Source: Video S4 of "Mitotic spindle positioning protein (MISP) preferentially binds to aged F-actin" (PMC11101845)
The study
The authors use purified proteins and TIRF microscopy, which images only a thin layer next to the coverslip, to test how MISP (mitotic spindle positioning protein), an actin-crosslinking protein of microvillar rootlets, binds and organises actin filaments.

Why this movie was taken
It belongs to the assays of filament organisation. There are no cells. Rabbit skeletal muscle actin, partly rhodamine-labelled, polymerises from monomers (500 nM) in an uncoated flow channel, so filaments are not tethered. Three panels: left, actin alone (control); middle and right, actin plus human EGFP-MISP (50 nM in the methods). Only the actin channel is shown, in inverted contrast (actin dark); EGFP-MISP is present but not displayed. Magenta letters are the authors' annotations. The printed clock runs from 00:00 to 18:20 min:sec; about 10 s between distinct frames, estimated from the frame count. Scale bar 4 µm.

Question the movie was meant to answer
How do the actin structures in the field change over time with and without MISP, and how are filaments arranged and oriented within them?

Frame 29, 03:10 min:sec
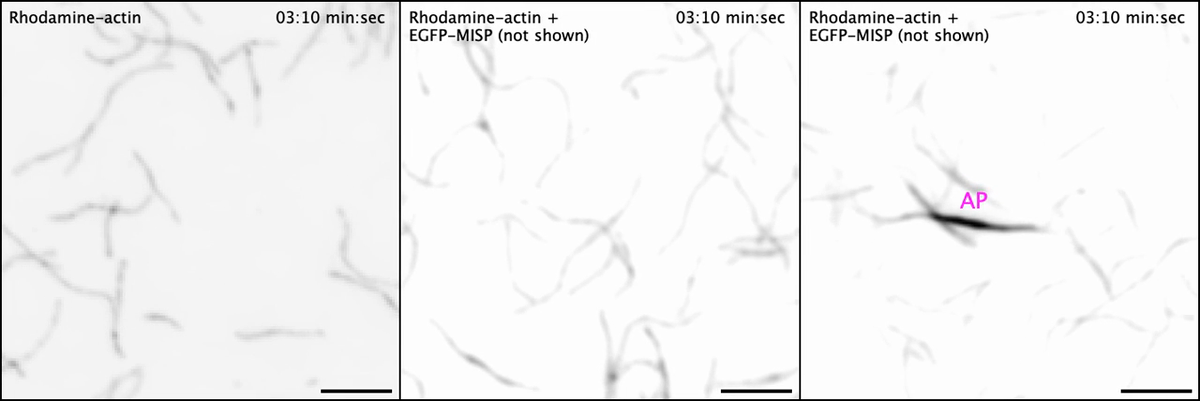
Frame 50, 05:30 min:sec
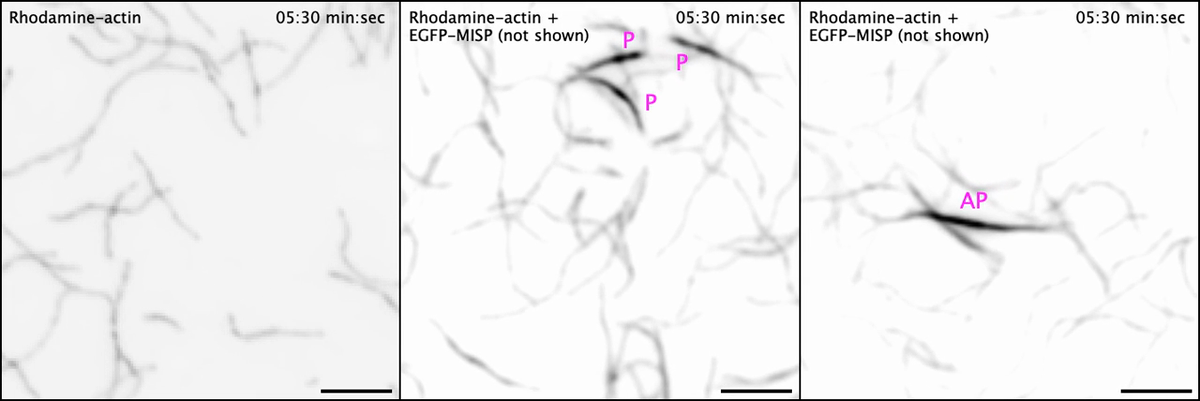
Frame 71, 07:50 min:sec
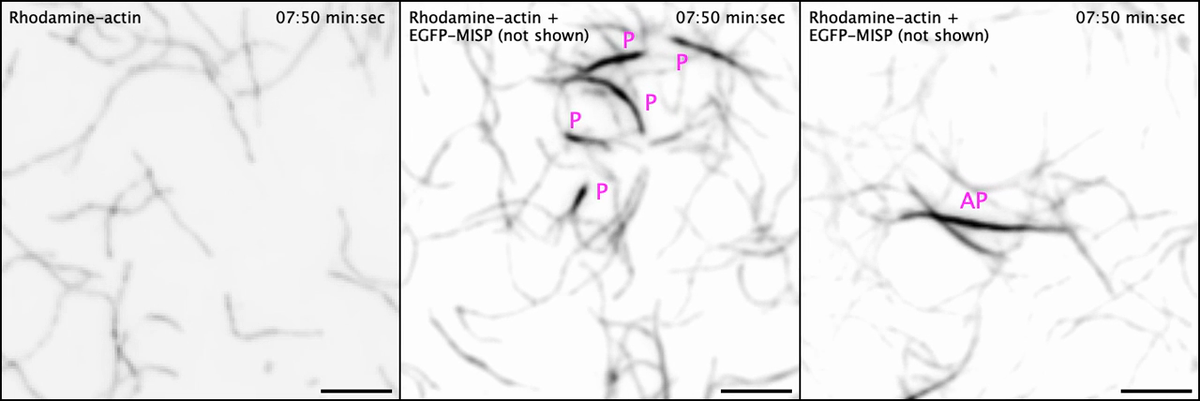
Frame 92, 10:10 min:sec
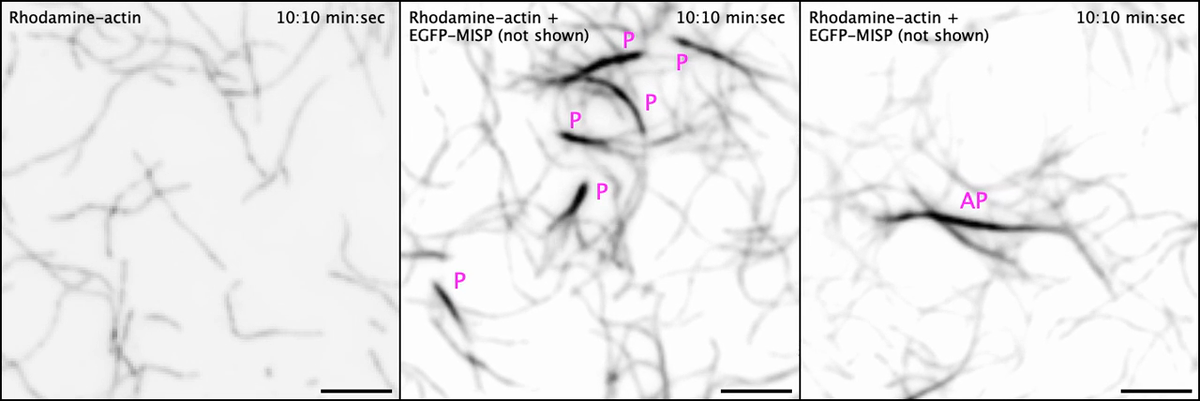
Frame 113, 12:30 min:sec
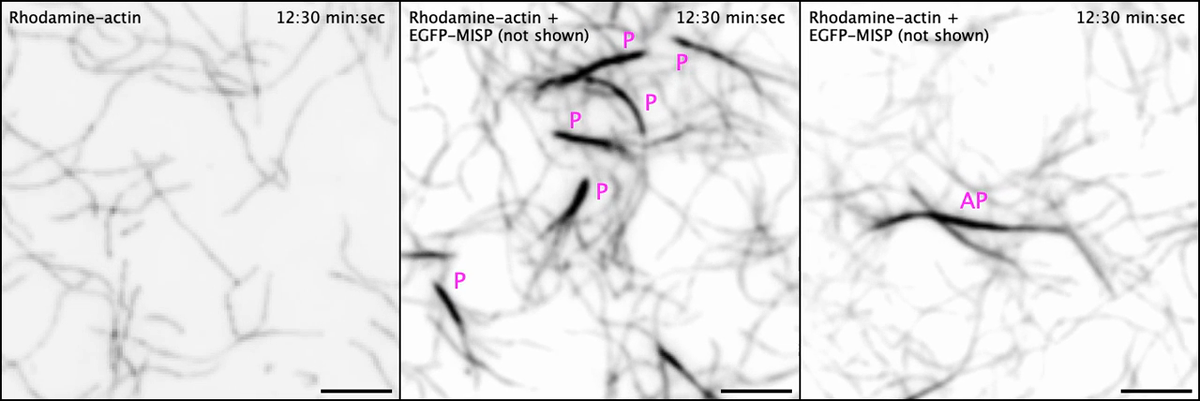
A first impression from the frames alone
A short, blunt rod appears late, then puts out many tails from one end, like a broom with a common starting line. Seen: the rod first appears at about 05:10-05:30 where only a faint short filament lay. It darkens in place to a rod of roughly 1-2 µm by 06:20-07:50 with few visible tails, then many thin filaments fan from its lower end by 10:10 while the blunt end hardly moves. Established: barbed ends grow fast, so one-sided growth indicates shared polarity. Inference: most other filaments in the field are already several µm long, so a bundle whose tails emerge together from a short rod may consist of young, short filaments with pointed ends in register. MISP clusters might therefore nucleate or stabilise new filaments locally, or hold pointed ends together, and not only crosslink old filaments. The main alternative is an older bundle whose tails were above the TIRF layer and settled later; some fan extension was faster than control elongation, which favours partial settling.

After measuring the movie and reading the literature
Short actin broom lands, then grows one way
A short bundle of actin filaments made with the protein MISP seems to come down onto the glass and then spreads from one end into a broom, none of its four measured tips growing faster than a nearby single filament; the paper already describes such landings, and nothing here shows that MISP starts new filaments.

The movie asks how MISP arranges actin filaments. The first reader noticed a short blunt rod that turns into a broom and suggested that MISP might start new filaments locally. The tests that would settle this (z information, filament dating, a nucleation assay) cannot be run here; what follows is what one actin channel can show.

The event is real. In frame 47 the spot holds only a neighbouring filament; in frame 48 a grey rod is there. It darkens to saturation by about 08:00 while a fan grows from its lower-left end.

Three details change the story. First, the rod does not build up from a spot. Its lower part shows first and the blunt edge last, moving 0.56 µm away from the fan in 20 s and then stopping. A second rod does this more clearly, 1.3 µm in a minute. That makes two of six labelled rods by clean measurement; two more do so by eye, though for one of these the half-maximum edge disagrees; two could not be assessed. Pointed ends hardly change at this actin concentration, so the simple inference is a tilted rod lying down into the TIRF layer.

Second, it was soon longer than 1-2 µm: by frame 54 it reached 3 µm. Its tails appear over about three minutes and end at different distances. A common starting line, if any, lies inside a saturated rod.

Third, no tail is unusually fast. Of four tips, the longest advances at 0.85 µm/min, like an adjacent single filament at 0.87-0.90; one reaches 0.64-0.86, and two are slower, at 0.50-0.58 and 0.25-0.30. Ordinary barbed-end growth is therefore shown for one tail only; the slow spike may be a zippering front.

One part of the inference survives as a weak bound. Run backwards, the longest tail would have started no earlier than about 2.6 min, if growth was constant and its pointed end sits at the blunt end. But short pieces also turn up late without MISP (10 detections), so young filaments need no MISP nucleation.

The paper already describes this: multi-filament bundles landing, elongating in one direction, and brooms with MISP at one end, attributed to bundling in solution. Fig. S3B shows this very rod with MISP on it; Fig. 4 covers only two-filament events. Fascin acts similarly on short filaments.

Verdict: a described landing event. Nucleation on the surface is contradicted; nucleation in solution is untested and unlikely.

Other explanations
(a) MISP nucleates or stabilises filaments at that spot on the surface. About 2%. For: short at first, darkens. Against: abrupt multi-filament arrival, late blunt edge, staggered tails.

(b) MISP nucleates filaments in solution and the young bundle then lands. About 6%. For: extrapolating the longest reach (2.5 µm at 5.6 min, 6.3 µm at 9.9 min) back to the blunt end gives a start no earlier than about 2.6 min, later than filaments already micrometres long at 00:00. This rests on 1 of 4 tips and assumes constant growth, tips visible in TIRF and a pointed end at the blunt end; the slow tips show constant growth is not general. Against needing it: the actin-only panel also receives isolated short pieces at 7.6-13.8 min (10 automatic detections, 0.5-2.1 µm; partial landings or fragments may be included).

(c) An old bundle with long tails above the TIRF layer that settle later. About 12% for the longest tail (against: smooth advance, r 0.99-1.00, at single-filament speed); may well hold in part for the darkening and the later tails.

(d) Pointed ends held in register by MISP in solution. Compatible with the best explanation and proposed by the authors; not resolvable here because the rod saturates.

(e) De novo bundling of surface filaments. About 3%. Against: no precursor filaments merge at the site.

These overlap, so they do not sum to one.

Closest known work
Nearest: PMC11101845 (source, opened): same event, same movie, same landing and one-sided elongation reading. Left as new: only the details that the blunt end appears late and that the measured tips do not outrun a single filament; neither changes the paper's reading. PMC9479110 (opened in passages): fascin bundles short filaments into discrete polar bundles that elongate mainly from one end, with early cross-linking as a template; different bundler, preformed short filaments. PMC2538570 (opened in passages): actin/fascin bundles radiate from Arp2/3 asters with barbed ends outward; there Arp2/3 supplies the nucleation. PMC11754657 (title and abstract opening only): MYO15A as a nucleation-promoting factor, the kind of test missing here. PMC12674126 (abstract opening only): villin, a bundler, bound to an actin nucleus; not about MISP.

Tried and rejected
Middle-panel single filaments for a speed reference: two usable (0.87-0.90 and, noisily, 0.69); three other paths failed because of crossings or path choice, so the panel reference is thin. Top P rod's blunt edge: runs off the measuring line and merges with other dark pixels. Rod 3: half-maximum edge did not show the backward shift that is seen by eye, so it is not counted as measured. Reach by sector in the two steepest sectors after frame 69 is contaminated by other filaments. Automatic newcomer count in the middle panel includes thresholding fragments and is not used. My first draft generalised single-filament growth to the fan; measuring three more tips went against that for two of them, and the claim was narrowed. Width growth not used because of saturation. Literature searches found only the source as a direct match.

